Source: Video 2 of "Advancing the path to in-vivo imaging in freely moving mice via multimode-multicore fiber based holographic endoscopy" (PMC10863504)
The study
The authors test a thin optical fiber with 61 hexagonally arranged corelets as a holographic endoscope for fluorescence imaging in the brains of isoflurane-anaesthetised adult mice.

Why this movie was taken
It records imaging while the fiber is inserted into the cerebellum through a craniotomy. The mice are transgenic (EAAT4 promoter) and express eGFP in a subset of cerebellar Purkinje cells; green is fluorescence excited at 488 nm by a focus raster-scanned across the fiber facet (multimode regime). Single panel; the disc is the fiber's field of view, about 230 µm across, with the imaging plane set about 15 µm from the facet. The paper warns that the corelets cause imaging artefacts, so a fixed, regular spot pattern is likely to come from the fiber. Heartbeat and breathing can cause motion artefacts. Insertions in the study reached up to about 3 mm; the depth and timing of these frames are not given.

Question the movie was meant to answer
What can be seen through the fiber as it is inserted into living, labelled brain tissue, and how does the view change?

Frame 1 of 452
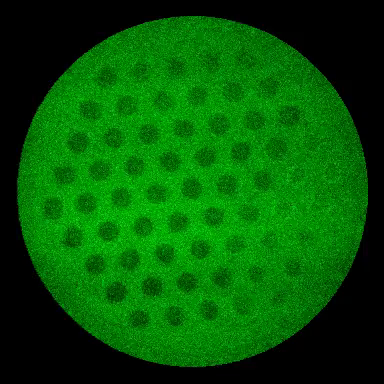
The system is the cerebellar cortex of a living, anaesthetised mouse, where Purkinje cells form a single sheet of large cell bodies between the molecular and granular layers. From other work, each Purkinje cell spreads a flat, spiny dendritic tree toward the pia, gathers parallel- and climbing-fiber input there, and sends an inhibitory axon down to the deep nuclei. EAAT4 is a glutamate transporter enriched in these cells, at levels that differ between parasagittal zones; here its promoter drives eGFP in only a subset, so labelled somata and processes should stand out against unlabelled neighbours. Because the cortex is folded, an advancing fiber could cross its layers more than once, and the experiment asks which of these structures become visible on the way.

At this moment no Purkinje soma, dendrite or axon is resolved. The fluorescence is a diffuse haze, and the dark spots sit on a regular hexagonal lattice, so they are the fiber's corelets rather than unlabelled cells or vessels. Probably no labelled cell lies in the thin zone just beyond the facet, and the fiber may still be at or above the brain surface. The haze could be out-of-focus eGFP, tissue autofluorescence or fiber background; this frame cannot separate them.

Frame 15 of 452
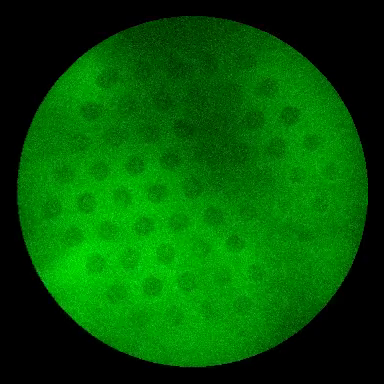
The cortical tissue now seems to be coming close to the facet: the nearly even haze has given way to broad regional differences in fluorescence that ignore the corelet lattice. Early brightness bands came and went, probably from motion during the scan, but a dark zone then formed by about frame 13 and sharpened while the tissue beside it brightened. At least part of the signal therefore now comes from the brain, probably out-of-focus eGFP in Purkinje dendrites of the molecular layer plus some autofluorescence.

The dark zone, roughly 50–80 µm wide with blurred edges, could be a pial vessel, since haemoglobin absorbs both the 488 nm excitation and eGFP emission. A patch of unlabelled Purkinje cells, blood on the surface or uneven contact with the tissue would also fit, and no flow is visible to decide. Still no soma or dendrite is resolved, so labelled cells probably remain beyond the focal plane.

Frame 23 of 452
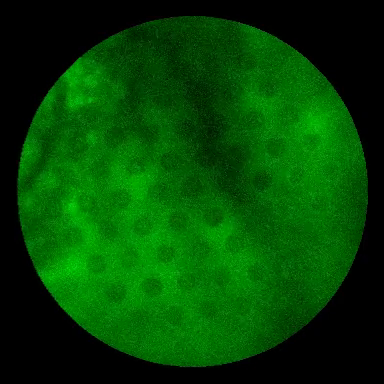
The fiber has probably reached the cortical surface on one side, where eGFP-labelled tissue now lies close to the focal plane. A patch near the upper-left rim brightened by frame 16 and then held, but fine structure appeared abruptly between frames 20 and 22. That patch, about 25 µm across, now breaks into bright and dark detail, and spots of roughly 8–10 µm and short streaks emerge along the same side. They ignore the corelet lattice, so they belong to the brain. They are small for Purkinje somata, typically about 20 µm, and are more likely clustered dendrites in the molecular layer, though no branching is resolved.

A curved dark channel about 10 µm wide beside them is probably a small vessel or capillary. The larger dark zone stayed in place and now reads as an oblique band, which favours a blurred pial vessel, though no flow confirms it. The opposite side remains hazy, suggesting that the tissue surface is curved or tilted against the facet.

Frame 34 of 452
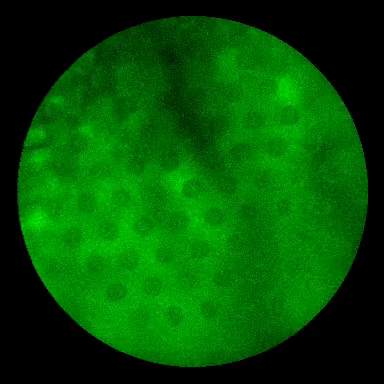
The cerebellar tissue is sliding sideways across the facet as a fairly coherent sheet, while the corelets stay fixed. From about frame 25, labelled patches on both sides and in the centre move toward the upper-left rim, by roughly 30–45 µm in total. The bright patch seen earlier leaves the field by about frame 30, and the dark channel beside it is also lost. The drift keeps one direction, so heartbeat or breathing alone is unlikely; the fiber is probably pushing or dragging compliant tissue, or entering at a slant. The slightly unequal shifts could reflect stretching or different depths.

The oblique dark band moves with the tissue, which supports an anatomical structure. It narrows to roughly 20–25 µm with clearer edges, as a pial vessel nearing focus would, though flow remains unseen. A broader, fainter dark band appears on the lower right and could be another vessel. Labelled spots briefly sharpen into streaks near frame 27, then soften, so depth probably changes too. No Purkinje soma or branching dendrite is resolved.

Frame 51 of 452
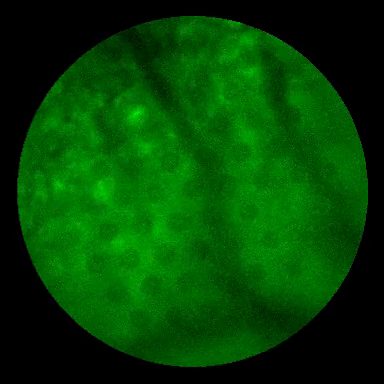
The cerebellar tissue keeps sliding past the facet, and more labelled fine structure is coming into focus. After a near-pause until about frame 37, the sheet resumes its slide in the same direction; trackable patches travel very roughly 50 µm in total. This persistence again favours drag or displacement by the fiber over heartbeat or breathing.

From about frame 43, haze on the leading side resolves into spots and short strands of roughly 5–10 µm. These are probably eGFP-filled Purkinje dendrites in the molecular layer, cut at different angles. One rounded patch of about 13 µm could be a small soma or a dendrite cluster, but no cell outline is clear.

The dark band narrows to about 15 µm and sharpens, while a second, nearly parallel band emerges on the right. Their continuous, curving courses suit a branching vessel network better than unlabelled cells or patchy contact. The first band appears to continue into a broad, blurred dark zone near the lower rim, possibly a larger vessel out of focus. Flow is still not visible.

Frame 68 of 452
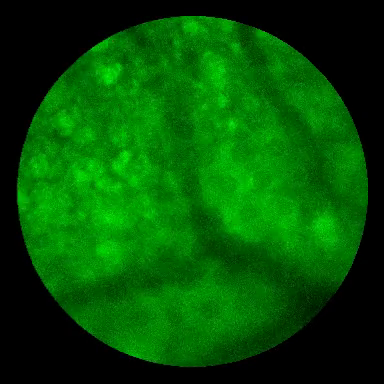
The fiber is still displacing the cerebellar tissue, and a branching vessel network now comes into clearer view. The sheet moves toward the upper rim by roughly 50 µm in steps, resting around frames 54–57 and 59–62, then sliding faster. Stop-and-go motion without rebound suggests stepwise insertion or stick-slip drag rather than heartbeat or breathing.

The broad dark zone near the lower rim resolves into two diverging arms, each about 15–20 µm wide, that meet the first band at a Y-shaped junction. A junction travelling with the tissue strengthens the vessel reading, with haemoglobin probably making the shadow, but flow remains unseen.

Two rounded labelled patches of about 11–14 µm sharpen and travel together; the leading one is lost at the rim by frame 68. More patches then crowd the left side as fluorescence rises across the tissue, probably from labelled processes nearing focus. These fit thick Purkinje dendrites cut across, or partial somata. A larger blurred patch entering on the right, about 16–20 µm, could be a soma, but no attached dendrite confirms it.

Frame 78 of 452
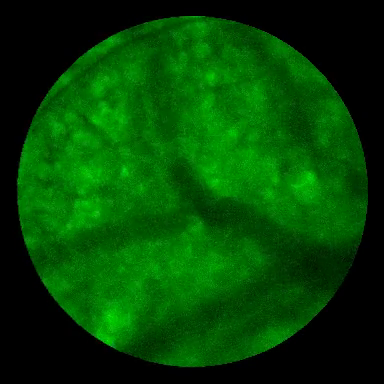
The fiber continues to displace the cerebellar tissue, bringing more of the vessel network into view. The sheet moves about 33 µm toward the upper rim in slips of roughly 8 µm, resting near frames 71–72 and 73–75. This repeats the earlier stop-and-go without rebound.

The Y-junction's left arm becomes more distinct, and another broad dark band enters below, converging with the right arm near the rim. Such convergence supports connected pial or superficial vessels, probably darkened by haemoglobin, though flow remains unseen. The stem darkens at the junction but blurs farther up, so it may slope through the focal plane.

The right-hand labelled patch, about 16 µm, sharpens from frame 76 and shows uneven internal fluorescence. A second patch, about 20 µm, enters at the lower left after frame 68. Either could be a Purkinje soma or a dendrite cluster; no attached dendrite decides. Round dark spots below the junction do not follow the tissue and are spaced like corelets, so they are probably not unlabelled cells.

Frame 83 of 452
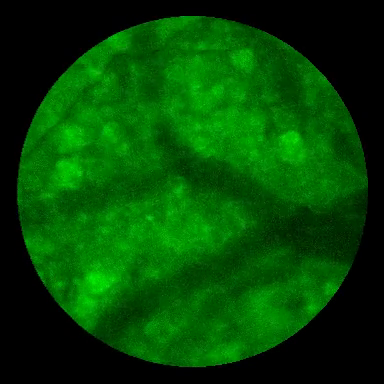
The fiber keeps displacing the cerebellar tissue, now bringing possible Purkinje somata into focus. The right-hand labelled patch keeps a rounded form of about 16–21 µm while it travels with the sheet, so it belongs to the tissue, and its size favours a soma over a thin dendrite. The brighter margin and dimmer interior it shows at frames 79–80 appear as it passes over a corelet and are probably the fiber's imprint; no attached dendrite is seen. Similar bodies of about 15–16 µm become distinct on the left, and another near the upper rim from frame 81. They could be partial somata of the labelled subset.

The sheet moves another 27 µm toward the upper rim in three slips of about 9 µm each, separated by single-frame rests. Such equal steps fit stepwise insertion, or drag that releases at a steady threshold.

The lower dark band now clearly joins the Y-junction's right arm in a broader trunk, about 30–35 µm wide, strengthening the vessel-network reading, though flow remains unseen. A thin dark arc at the upper left shifts inward against the sheet, so it may be a tissue fold or an optical effect.

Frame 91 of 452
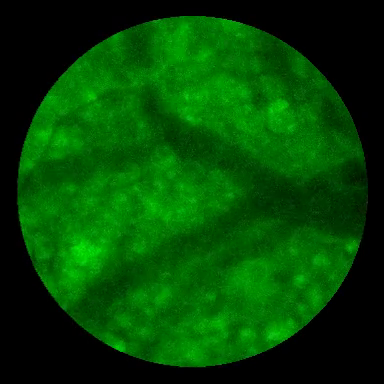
The tissue first rests against the fiber, then slips again. Somata and vessels hold position from frames 83 to 88, then shift about 10–11 µm by frame 90 and as much again by 91, still toward the upper rim. Brightness and the thin dark arc keep changing during the rest while the tissue does not move, so the pause is real and again fits stepwise insertion or stick-slip drag. The arc's reshaping while the tissue is still favours an optical effect over a fold.

The slip probably also changes depth slightly. The right-hand body keeps its size as it travels but dims, still compatible with a soma with no visible dendrite; the left bodies fade and blur. By frame 90, a cluster of labelled spots, mostly 6–9 µm, appears along the lower rim, too small for whole somata and probably thick Purkinje dendrites cut across. The branching dark network moves coherently with the tissue; flow remains unseen.

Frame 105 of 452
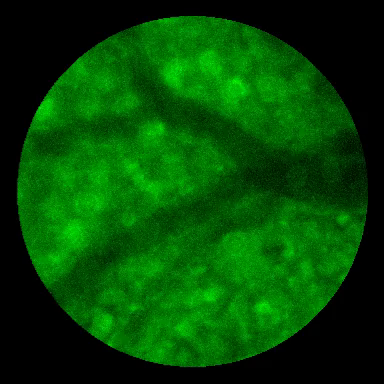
The labelled Purkinje tissue moves across the facet as the fiber slips in steps. The tissue rests until frame 96, shifts about 10 µm toward the upper rim by 98, rests until 103, then shifts another 9 µm by 105. These two similar jumps separated by rests further favour stepwise insertion or stick-slip drag.

Rounded bodies of about 13–16 µm emerge above the Y-junction and between its arms, sharpening by 105 while the earlier right-hand body fades. Several of them, including the row above the junction, lie on corelets, which now look brighter than their surroundings rather than darker. Labelled tissue lit up in front of a corelet would look like a round cell body, so these are weak candidates for somata. Their appearance without much sideways travel could be that effect or a change of depth. By 105, a patch between the arms resolves into a curved, beaded strand about 25–30 µm long, possibly a thick dendrite or adjoining bright spots.

The dark network keeps its branching pattern as it shifts with the tissue, still suggesting vessels, without visible flow. A dark gap about 15 µm wide at the lower right travels with the sheet, so it is anatomical: perhaps an unlabelled soma or a vessel cut across.

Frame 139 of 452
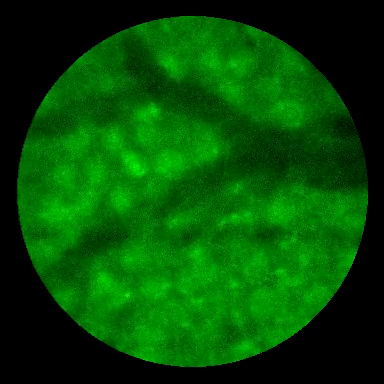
The tissue makes one more slip and then settles into its longest rest so far. Somata and vessels shift about 10–11 µm toward the upper rim by frame 110, then hold position to 139, so insertion has probably paused or drag has balanced tissue tension. No clear pulsation appears at this sampling.

Rounded labelled bodies of about 13–18 µm now stand out between the vessel arms and below the trunk. About four in ten sit on corelets, several times more than chance, and the most compact one between the arms, about 15 µm long, lies exactly on one. These are therefore probably labelled tissue sampled through fixed bright spots of the fiber; some may still be Purkinje somata, but roundness alone cannot show it. The shrinking of the earlier 25–30 µm strand to that compact body has the same explanation and says little about a dendrite.

During the rest, fine spots at the lower right soften, arcs around the dark gap fade, and a beaded streak about 20 µm long sharpens beside it by 139. With no sideways motion, this suggests slow axial settling of the tissue, or changing fiber optics. Labelled tissue also partly veils the lower vessel arm; flow remains unseen.

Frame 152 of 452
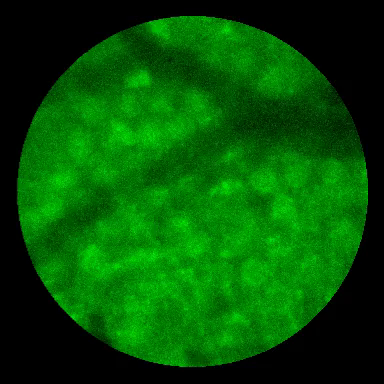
The long rest ends and the cerebellar tissue slips past the fiber again. Somata and vessels hold position to frame 147. At 148 the lower tissue has already moved roughly 9 µm while the upper tissue has not; the upper part catches up by 149. This probably means the slip happened during one scan, rather than that the tissue sheared. A second slip of about 12 µm toward the upper rim follows by 152. Movement resuming after so long a rest again fits stepwise insertion or stick-slip drag.

The compact body between the vessel arms lengthens at 149–150, then rounds and merges with neighbours. Because it had lain on a corelet, the change may be labelled tissue sliding off that fixed bright spot rather than a change of depth. Below the trunk, adjacent bodies of about 14–17 µm emerge; many coincide with corelets, so they need not be Purkinje somata, and dendrites cut across remain possible. At the lower left, a faint streak 30–40 µm long lies beside a rounded body; it could be a Purkinje process, but no continuous attachment is clear. The vessel network keeps its branching, still without visible flow.

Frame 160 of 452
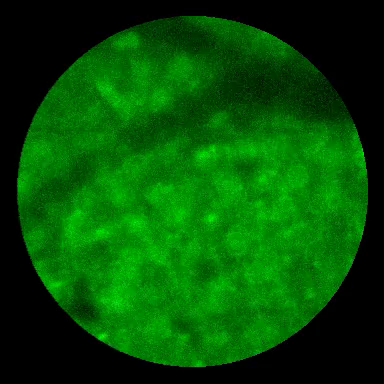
The fiber displaces the cerebellar tissue in two more discrete slips, each about 12 µm toward the upper rim. One falls between frames 154 and 155 and the other between 157 and 159, with the tissue nearly still around them. These steps match several earlier ones in size, which favours stepwise advance over irregular stick-slip. In related fiber-endoscope work the animal is moved against a stationary probe by stepper motors (PMC10798506), which could give such steps, although drag or an oblique approach is still needed to explain the sideways motion.

Each slip carries the tissue about half the spacing between corelets, so labelled structures pass on and off these fixed bright spots and seem to change shape. Between the vessel arms, a rounded body becomes an oblique streak about 25–30 µm long by 159. Below the trunk, a row of bodies merges into a band about 50 µm long. These could be thick Purkinje dendrites or neighbouring profiles blurring together; no soma–dendrite attachment is clear, and a change of depth is possible but not required. The earlier lower-left streak breaks up, which weakens its reading as one continuous process. A rounded body of about 14 µm below the trunk keeps its place on a corelet through both slips while the tissue moves, so it is a fiber imprint rather than a soma. The vessel network travels with the tissue, still without visible flow.

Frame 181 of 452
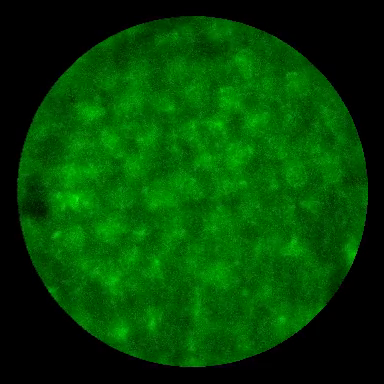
The fiber keeps displacing the cerebellar tissue, carrying it past the vessel network into a field crowded with labelled patches. A dark gap about 15–20 µm wide near the left side travels some 75 µm toward the upper-left rim in discrete slips, which come fastest after frame 171, and the vessel trunk leaves by about 177. At 163 only the lower tissue has shifted and the upper part follows at 164, another slip during one scan.

A labelled streak below the trunk breaks into beads, nearly vanishes by 174, then regains its earlier form at 177. Two slips carry the tissue about one corelet spacing, so the streak may fade and return as it crosses the fiber's fixed bright spots; compression and relaxation of the tissue, or breathing, could also carry it out of focus and back.

By 181, patches of roughly 10–16 µm fill the view. About four in ten coincide with corelets, far more than chance, so much of this crowding is probably continuous labelled tissue, such as Purkinje dendrites, broken up by the fiber's sampling; some may be partial somata. One closed, rounded outline on the right stays put while the tissue slides, and the study's companion insertion movie shows rings at almost the same place before tissue structure appears. It is therefore a corelet imprint, and earlier soma readings based on rounded outlines need caution.

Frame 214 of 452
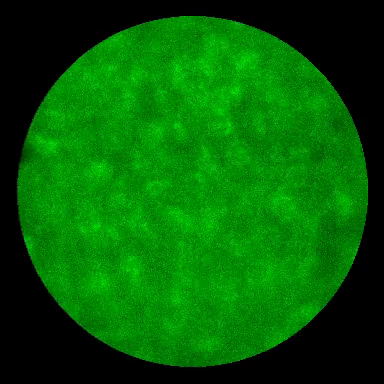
The cerebellar tissue rests to frame 189, then resumes its slide toward the upper rim in smaller steps than before. Discrete slips of about 5–8 µm fall near frames 190, 194, 198, 208 and 210, with rests between them, and carry the sheet about 33–38 µm by 214. The dark gap at the left rim and a labelled patch near the right rim shift alike, so the sheet moves coherently. Smaller regular steps fit a finer stepwise advance better than continuous creep.

The labelled patch beside the gap contracts from about 25 µm to a compact 14 µm body with a short projection at 197–203, then blurs. It could be a Purkinje soma with a dendrite stub, overlapping dendrites, or labelled tissue brightened by a corelet. A straight streak about 40 µm long persists through the rest and shifts with the tissue, making a labelled process plausible.

At 214 the haze is about a fifth brighter than in the frame before and detail is weaker. The haze also jumps at 208 and 210 as the tissue slips, so defocused eGFP during motion or changed light coupling could explain it. The fixed rounded outline on the right is hard to see against this haze.

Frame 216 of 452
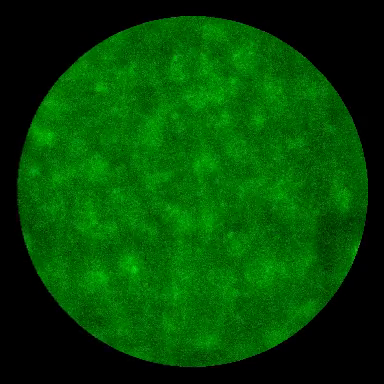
The tissue completes one more slip and then rests. Between frames 214 and 215 patches in the upper field move about 5 µm toward the upper rim, while those in the lower field move only 1–2 µm because they had already shifted about 3 µm during the scan of frame 214; all then hold through 216. The unequal shift is therefore probably a slip caught partway through one scan rather than stretching of the tissue. The step matches the other recent ones of about 5–7 µm.

Small spots of about 6–8 µm appear in the upper field and a rounded body of about 15 µm forms near the centre, while earlier central spots fade. The small spots fit dendrites cut across. This exchange could reflect a small change of depth, or corelets brightening new parts of the labelled tissue after the slip, so the rounded body is only a weak candidate for a soma.

The diffuse haze falls by about a fifth from its brief peak at 214 while labelled patches persist, so the tissue has not lost its eGFP; less defocused fluorescence or changed light coupling could explain it. A dark zone near the right rim deepens but barely moves, leaving vessel and optical shadow both possible.

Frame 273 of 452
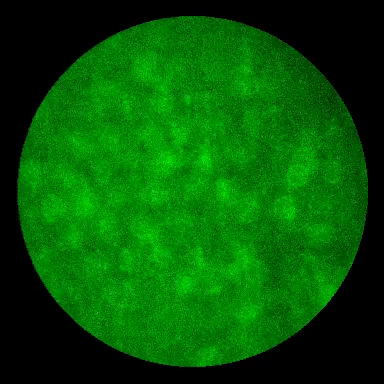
The cerebellar tissue stops its long slide toward the upper rim and begins to creep back. From frame 216 to 227 it still advances in slips of about 5–7 µm, some 33–38 µm in all, then rests near 228–230. From about 231 it drifts the other way, roughly 25–40 µm toward the lower rim and 20–30 µm to the left by 273, with the lower field moving most. The change from sharp steps to a slow, uneven drift suggests that the advance stopped and stretched tissue is relaxing around the fiber; slow withdrawal is also possible.

Labelled structure is mostly haze at 223–225 and returns within a few frames as crowded patches of roughly 8–15 µm, as if the last slips carried labelled tissue out of the focal plane and back; changed light coupling could contribute. By 273 about half of the brightest patches lie on corelets, so their number and roundness say more about the fiber than about Purkinje somata.

Two rounded outlines of about 14–16 µm on the right occupy nearly the same positions at 225, 235, 263 and 273, about 22 µm apart, while the tissue drifts past. They match neighbouring corelets, so they are fiber imprints brightened by whatever labelled tissue lies in front.

The dark zone at the right rim does not persist in place; a branching shadow nearby around 245 could be a vessel, but continuity and flow are not shown.

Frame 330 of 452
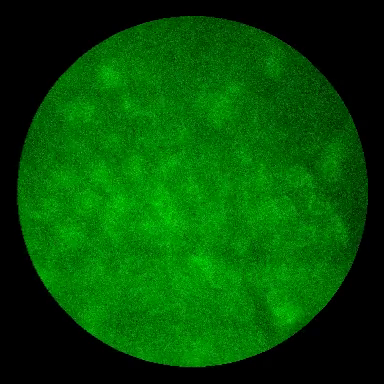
The Purkinje tissue keeps creeping back and then slides faster. From 273 to 321 labelled patches drift only about 10–16 µm farther toward the lower rim, so slowly that the field looks nearly still. Between 322 and 330 the sheet then jumps the same way in several steps, about 12 µm in the upper field but nearly 30 µm in the lower field. The unequal travel means that the tissue is stretching along the slide, or that parts at different depths move differently. The fiber may be withdrawing, or strained tissue may be recoiling.

From 301 to 321, an oblique streak about 35 µm long persists at the upper left, and a patch near the centre gains a tail, about 25–30 µm in all. The streak may be a thick dendrite; the patch may be a soma with a process, or overlapping profiles. A dark band roughly 15–18 µm wide beside the patch shifts down with it, so it is anatomical and could be a vessel, without visible flow.

By 330 the tailed patch can still be followed, but many details are lost and haze is stronger, so depth probably changes too; drifting light coupling could contribute. The upper of the two right-hand outlines leaves a faint rim in place while the tissue moves, supporting a corelet imprint.

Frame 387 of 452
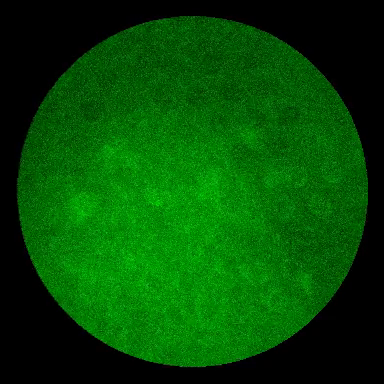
The cerebellar tissue continues its slide toward the lower rim and speeds up, which suggests that the fiber is being partly withdrawn or that tissue stretched by the earlier drag is rebounding. Labelled patches on the left and in the upper field barely move until frame 337, shift a few micrometres at 338, then travel about 40–55 µm by 357–359, fastest from about 344. The group narrows from side to side while spreading along the direction of travel, so the tissue may be deforming, or the patches may lie at different depths.

The slide then turns, and not everywhere at once. From about 360 patches in the centre and on the right, with a streak at the lower right, creep about 15–18 µm back toward the upper rim by 387, while the upper-left patch still sinks until about 376. Such unequal turning again points to tissue straining around the fiber; the streak could be a process, with no soma attached.

Most fine eGFP structure dissolves into haze that brightens below by 359 and later weakens, and the corelets stop looking bright and turn dark again in the upper field. Labelled dendrites or somata have therefore probably left focus, though changed light coupling remains possible. Faint rings on the right stay fixed, about 22 µm apart, throughout the slide, so they are corelet imprints rather than somata.

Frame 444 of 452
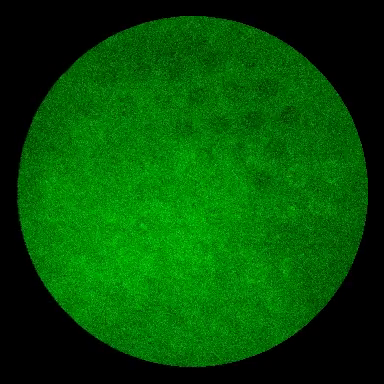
The cerebellar tissue slides back toward the upper-left rim, then settles as labelled Purkinje structures leave focus. Three patches on the left and in the upper-central field shift about 17–25 µm between frames 387 and 415, fastest around 397–406, and change little in position afterward. The lower-right streak moves the same way by about 10–13 µm, so the left side now joins the return that had begun in the centre and on the right. The return suggests renewed push or drag by the fiber, or elastic recoil after the earlier downward slide.

From 415 the patches dissolve where they lie, leaving mostly haze by 444, so eGFP-filled somata or dendrites have probably moved out of the focal plane. The fiber could have advanced into the granular layer, which lacks Purkinje somata, or pulled back from labelled tissue; uneven light coupling may add to the loss. Dark spots and rings stay fixed on the corelet lattice during the slide, so they are fiber imprints, not unlabelled cells. The corelets again look darker than their surroundings, as in the opening haze, which fits the loss of in-focus labelled tissue.

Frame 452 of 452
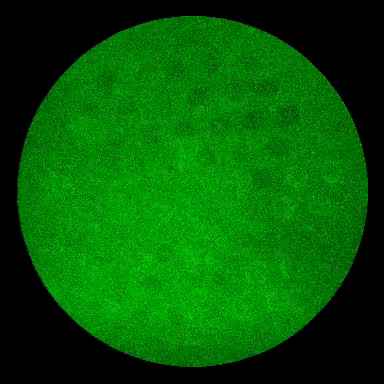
The Purkinje tissue does not visibly change over these last frames: no soma, dendrite or vessel comes back into focus, and no labelled structure can be followed sideways. The loss of detail seen by frame 444 therefore persists, so labelled cells probably remain outside the thin focal zone. Faint diffuse patches at the upper left and just above the centre hold their positions; they could be defocused eGFP-filled structures or fiber background.

The haze shifts from frame to frame. At frame 448 the upper field darkens with a sharp edge along the scan direction, then recovers by 449, too abrupt and brief to be a change in eGFP. Tissue motion or altered light coupling during the scan is more likely.

The view again resembles the opening haze with its fixed corelet lattice. It cannot show whether the fiber sits in the granular layer, among unlabelled cells, or pulled back from labelled tissue, and without a depth reading these remain open.

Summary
The cerebellar cortex stacks a dendrite-rich molecular layer, a single sheet of Purkinje somata and a granular layer, fed by vessels entering from the pia. Here eGFP marks only some Purkinje cells, so labelled structures stand out against unlabelled tissue and blood, which probably absorbs the light. At frame 1 the fiber sees only haze and its own corelets. Tissue contrast builds by frame 15, and fine labelled structure appears at 20–22. From about 25 to 227 the tissue slides toward the upper rim by more than 400 µm, mostly in regular steps of about 5–12 µm separated by rests, the longest from 110 to 147. A branching dark network, probably vessels, forms a Y-junction by 68 and leaves by about 177. Rounded patches of 8–18 µm then crowd the field, but from about 105 to 340 roughly 30–60% of the brightest sit on corelets, against about 10% by chance, so many are fiber imprints on labelled tissue. The tissue creeps back from about 231, faster at 322–330 and 338–359, returns upward from about 360 to 415, and loses its labelled detail by 444, leaving haze to 452.

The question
The movie answers it partly. Through the fiber, eGFP-labelled patches and short streaks can be seen (frames 68, 139, 216), along with a dark branching network that travels with the tissue and is therefore anatomical (68–177). The view changes from haze, through vessels among labelled tissue, to crowded patches and back to haze (1, 68, 139, 216, 452). Sideways slips, and the passage of tissue across fixed corelets, account for much of the rearrangement; structures that sharpen or dissolve during rests suggest depth changes too. No soma with an attached dendrite is convincingly resolved, and blood flow is not seen. Without depth readings, the layers crossed and the final position remain unknown.

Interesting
1. Stepwise slide and slow return. The tissue jumps in even steps (25–227), then drifts back smoothly and unevenly (231–321) before a faster slide. Even steps could be motor moves, as in related work where stepper motors move the animal (PMC10798506), and the drift could be strained cortex relaxing once they stop; withdrawal would also fit. I am confident of the motion, not the cause. Synchronised actuator and force records would separate these, and histology could check for strain damage.

2. A branching network without visible flow. The dark Y (68–160) is probably vascular, with moderate confidence. Flow may be too fast for the scan, or compression may have slowed it; the movie cannot tell. An intravascular dye of another colour with fast line scans would test both.

3. Corelets that change sign, and loss of labelled structure. Corelets look dark in the haze (1–68), bright while labelled tissue fills the view (about 105–340) and dark again by 385, as detail disappears. Their contrast may report whether labelled tissue lies near the focal plane; light coupling could contribute. The final loss could mark granular layer, weak EAAT4-promoter activity or withdrawal, with low confidence. Imaging a fluorescent sample at known distances would test the first idea; depth-logged insertion, then track sections stained for calbindin and eGFP, the second.

